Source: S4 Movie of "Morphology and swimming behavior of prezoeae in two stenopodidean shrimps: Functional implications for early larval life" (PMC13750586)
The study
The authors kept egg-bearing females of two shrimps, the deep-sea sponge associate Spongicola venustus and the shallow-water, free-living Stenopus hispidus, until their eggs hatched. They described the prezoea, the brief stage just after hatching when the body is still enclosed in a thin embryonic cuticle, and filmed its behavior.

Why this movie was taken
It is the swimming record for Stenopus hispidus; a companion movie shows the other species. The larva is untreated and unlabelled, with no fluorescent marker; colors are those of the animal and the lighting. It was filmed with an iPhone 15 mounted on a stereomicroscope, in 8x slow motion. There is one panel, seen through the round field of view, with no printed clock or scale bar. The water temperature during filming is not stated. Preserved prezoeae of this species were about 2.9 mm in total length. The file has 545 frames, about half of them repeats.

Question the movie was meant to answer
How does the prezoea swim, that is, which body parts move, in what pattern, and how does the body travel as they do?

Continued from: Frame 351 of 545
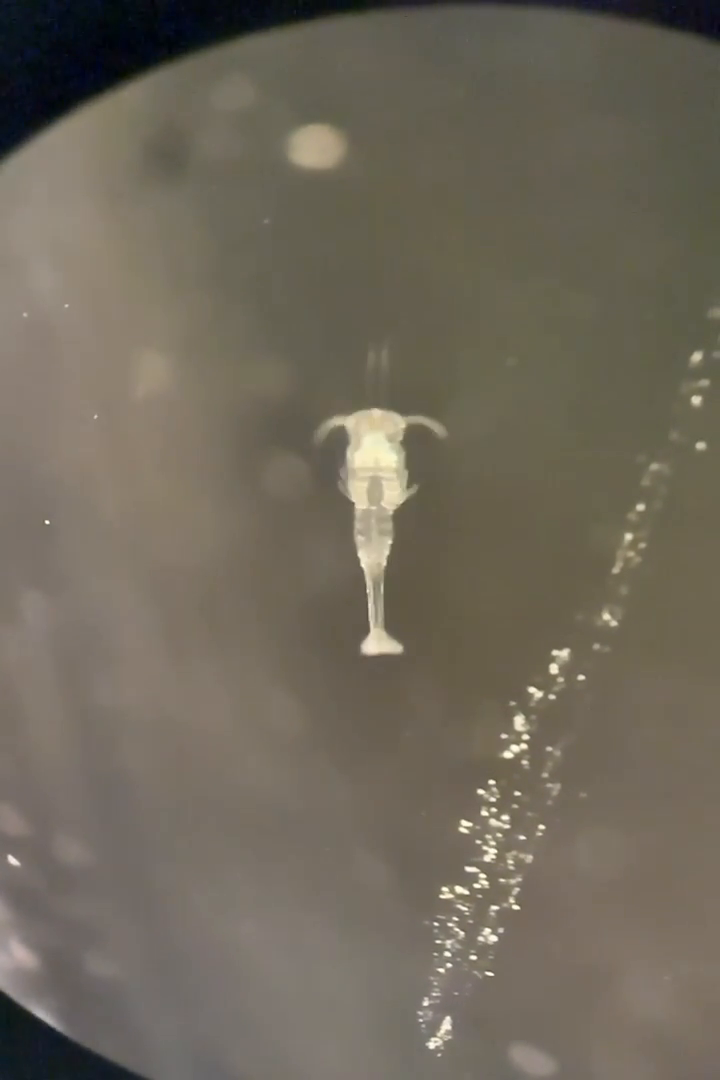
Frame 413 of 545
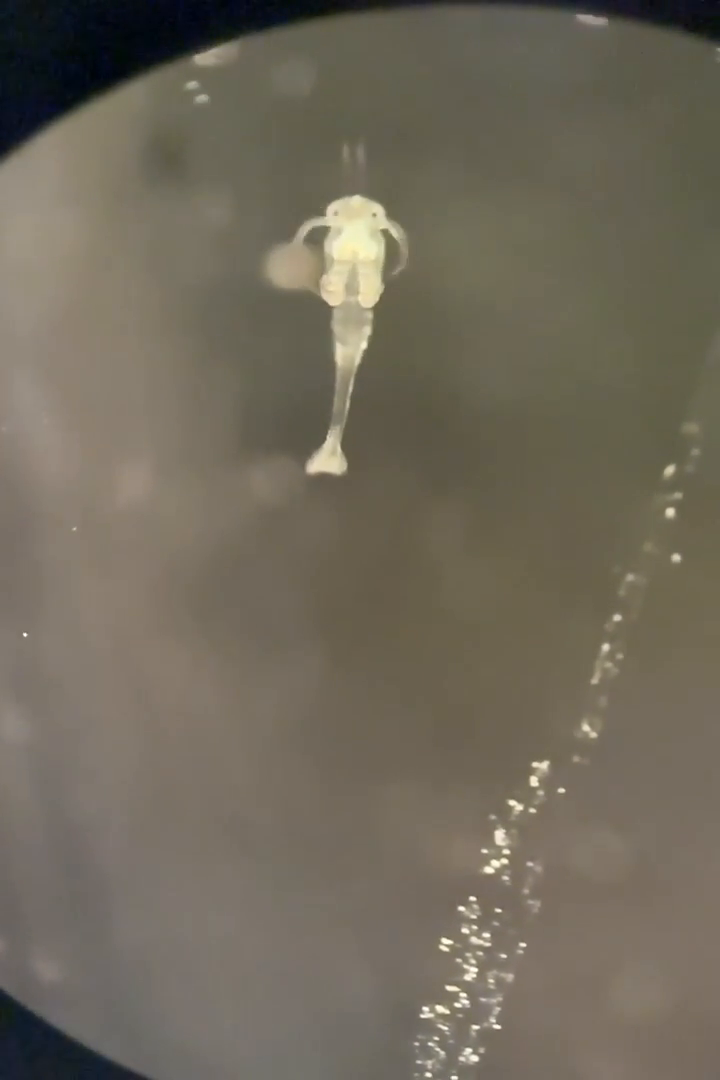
The prezoea makes its longest run yet, and its antennae are still the only visible motor. Against the particles it travels head-first by a little over one body length on five full beats. Both antennae reach into a forward V, pass straight out to the sides and sweep back beside the thorax, through an arc of about 110°. Each sweep carries the head forward by about a quarter of body length. On each return the body nearly stops and sometimes slips back by 2-3%, so even at this speed it coasts very little. The pace comes from long, matched strokes repeated without a pause.

The antennae hook along the body when fully swept back and return with trailing tips, so folding at the end of the stroke may add to drag and natural curvature.

Thorax and abdomen both look 10-15% longer and the eyes become distinct, so the whole body has probably pitched into the viewing plane, exaggerating some of the gain. Late on, the abdomen bends gently away from the particle trail, perhaps steering or trailing a turn. The maxillipeds shift in visibility without a beat matching the antennae.

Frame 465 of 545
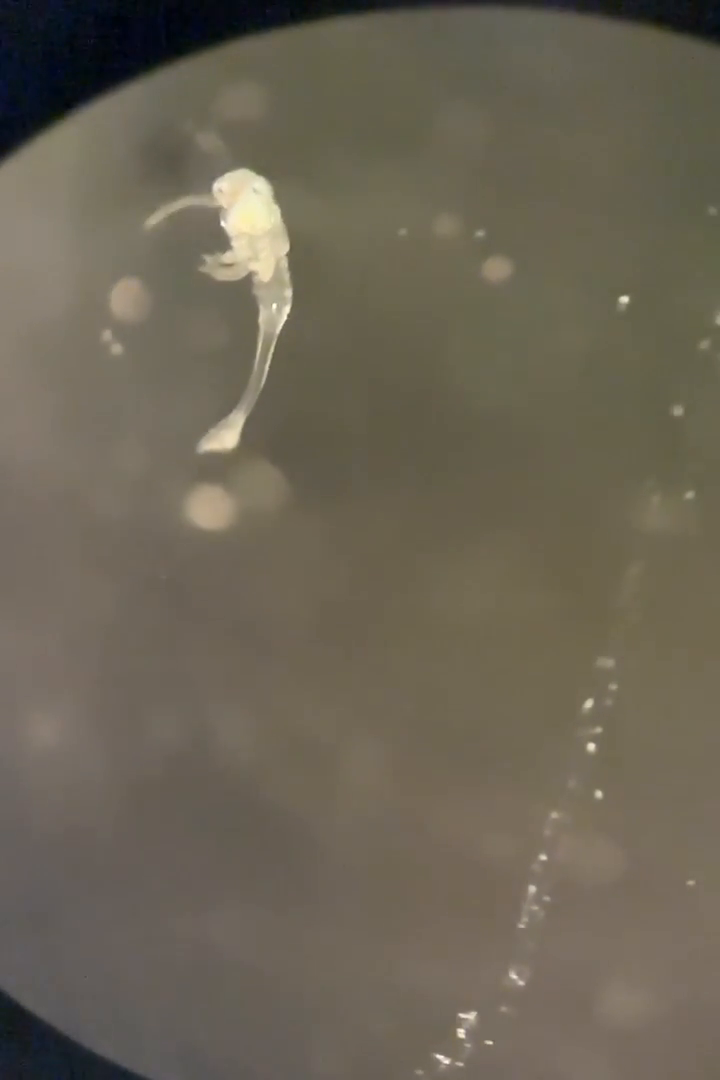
The prezoea keeps advancing on antennal strokes alone while it rolls and turns away from the particle trail. It makes four beats: both antennae swing from beside the body into a forward V with curved tips, then sweep back quickly. Whenever both can be seen, they move in step. Against the particles, the head gains nearly one body length, about 26-30% on each of the first three sweeps and 18% on the fourth. During each return it almost stops, with little or no slip, so the travel is still a series of separate thrusts.

The maxillipeds come into profile on the side away from the trail, and the far antenna becomes foreshortened and at times hidden, so the larva has probably rolled toward a side view. The head and thorax swing by roughly 15-20° away from the trail and the path finally veers the same way, leaving the body curved, concave toward the maxillipeds. This is probably mild ventral flexion made visible by the roll, perhaps aiding the turn. Unequal antennal thrust is also possible but cannot be judged with one limb foreshortened. The maxillipeds splay without a clear beat, and the gradual bend is no tail flip.

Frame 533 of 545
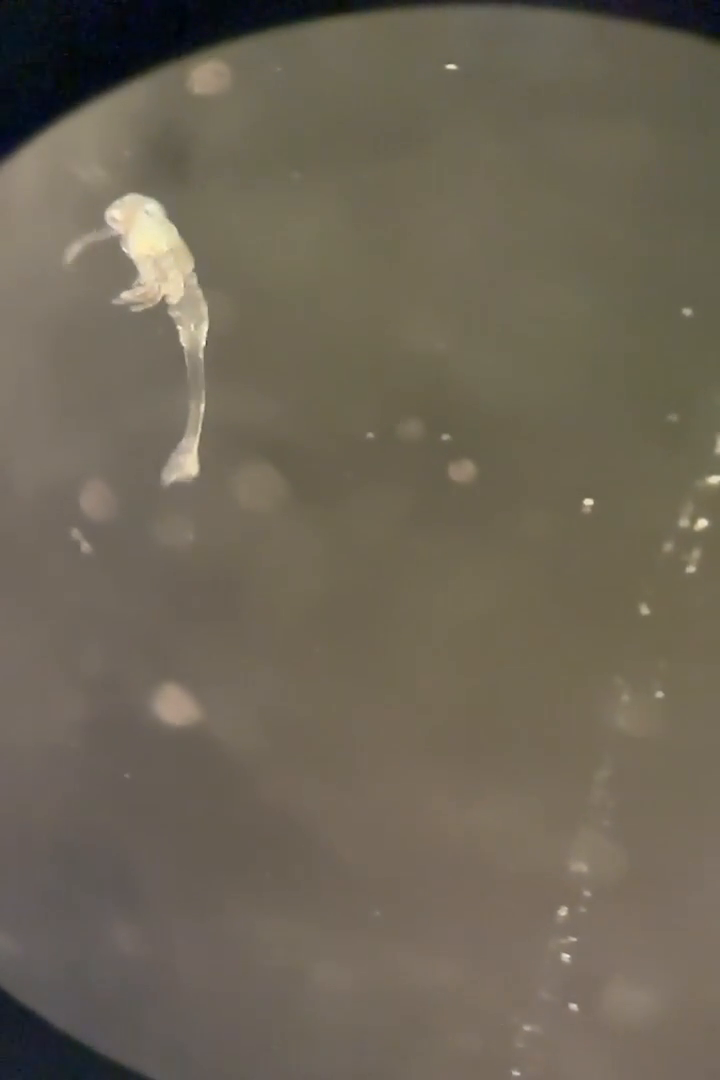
The prezoea keeps turning away from the particle trail under antennal power, holding its curved posture for most of the turn. The thorax swings by about 10° and the abdomen follows, so the body turns largely as one unit. The path also veers that way. A held ventral bend could act as a rudder, but unequal antennal thrust could produce the same turn. The far antenna is seen beating in step with the near one, yet it is too foreshortened for their strength to be compared.

Against the particles, the head gains about two-thirds of a body length on five beats. The first sweep yields about 26%, but the next four only 10-14% each, so swimming weakens. Most returns stall the body or cost a slip of 2-4%. After the third sweep the near antenna stays out to the side for about half a beat. The body stands still without slipping, so at this moment sinking does not carry it backward along its axis. The near antenna is straight and blurred in mid-sweep, hooked at the end and curved on the return.

The maxillipeds stay bunched without a clear beat, and no tail flip occurs.

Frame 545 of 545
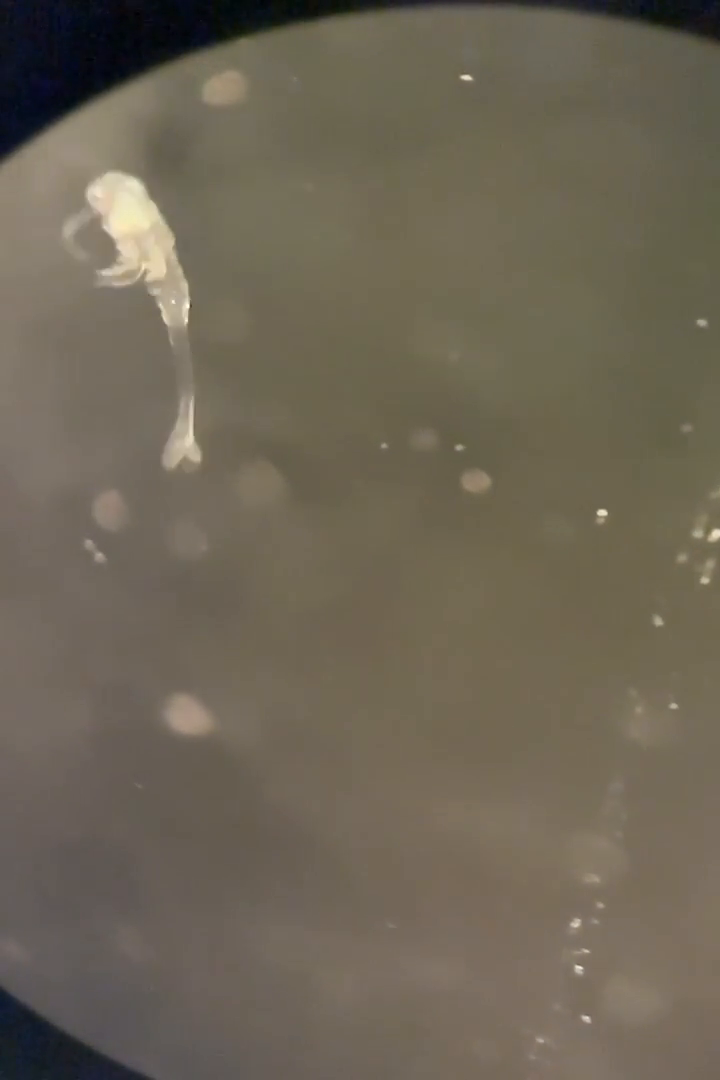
The prezoea makes one nearly complete antennal beat, a clear example of how stroke and travel are linked. The visible antenna swings forward with its tip trailing, then both antennae form a V ahead of the head. They then sweep back faster, pass straight and blurred out to the sides, and the visible one ends hooked beside the thorax. Measured against the particles, the larva slips tail-first by about 4% of body length during the return, then gains about 17% on the sweep. It advances only 1-2% more once the antenna is hooked, for a net gain of about 15%. So abrupt a stop suggests strong drag and little coasting.

The abdomen straightens gently and the telson shows its fork, probably through relaxation of the bend plus slight roll. The maxillipeds splay slightly, perhaps moved by flow, but do not row. The antennae remain the only visible motor.

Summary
The *Stenopus hispidus* prezoea swims head-first by rowing its paired antennae, while its maxillipeds show no clear beat and its abdomen mostly trails. The antennae reach forward into a V, then sweep back past the sides. The body surges on the sweep and stalls or slips on the return, so water drag probably stops so small an animal quickly. About 39 backward sweeps occur, one every 13-14 frames with few pauses.

From frame 1 to about 310 progress is halting. A sweep gains anything from almost nothing to about a fifth of a body length, and slips of up to about a tenth follow some of them. Between frames 97 and 139 one antenna is held while the other makes two beats, and the larva turns about 15° toward the held side. From about frame 320 to 475 both antennae sweep through a longer arc and each beat gains about 20-30%, with returns that cost little. The abdomen bends and then straightens (227-351). The larva rolls toward a side view and turns away from the particle trail with a held bend (413-533), and gains fall to about 10-20% per beat after frame 475. The whole path is roughly five body lengths, though pitching makes this approximate. Frame numbers stand in for times, since real time was not calibrated.

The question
The movie answers this well for which parts move and in what pattern, less so for speed. The two antennae are the only visible motor and usually swing together, though they can also be used singly. The backward sweep is the power stroke and the forward return the recovery: nearly all forward travel falls on or just after the sweeps. Travel is head-first and stepwise, with gradual turns and no tail flip. The maxillipeds splay without rowing. The beat is regular in frames but cannot be turned into beats per second, and small or out-of-plane limb movements could be missed. Copepod nauplii, which also row with head appendages, likewise move jerkily and slip backward during recovery [PMC3480368].

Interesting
1. The antennae are straight in mid-sweep but curved on the return and hooked at stroke end. Flexible tips may cut recovery drag, but natural curvature or folding could also contribute. Confidence is moderate. High-speed tracking of live strokes, compared with resting or anaesthetized antennae, would separate them.

2. The larva changes from halting to fast swimming after about frame 320. The beat interval hardly changes (about 14, then 13 frames), while the antennal arc grows from roughly 60° to 110° and left-right matching improves. Longer strokes, not faster ones, therefore go with the gain. A change of tilt could exaggerate both arc and travel. Two-camera filming with tracer particles would measure true arc, path and sinking.

3. The larva may steer in two ways. The turn at frames 97-139 coincides with one-sided rowing, which is probably its cause. The later turn (413-533) comes with a held abdominal bend while both antennae still beat in step, and could be a rudder effect or unequal thrust hidden by roll. Confidence is moderate for the first and low for the second. Three-dimensional tracking of both antennae and abdomen, or restraining one antenna, would test this.

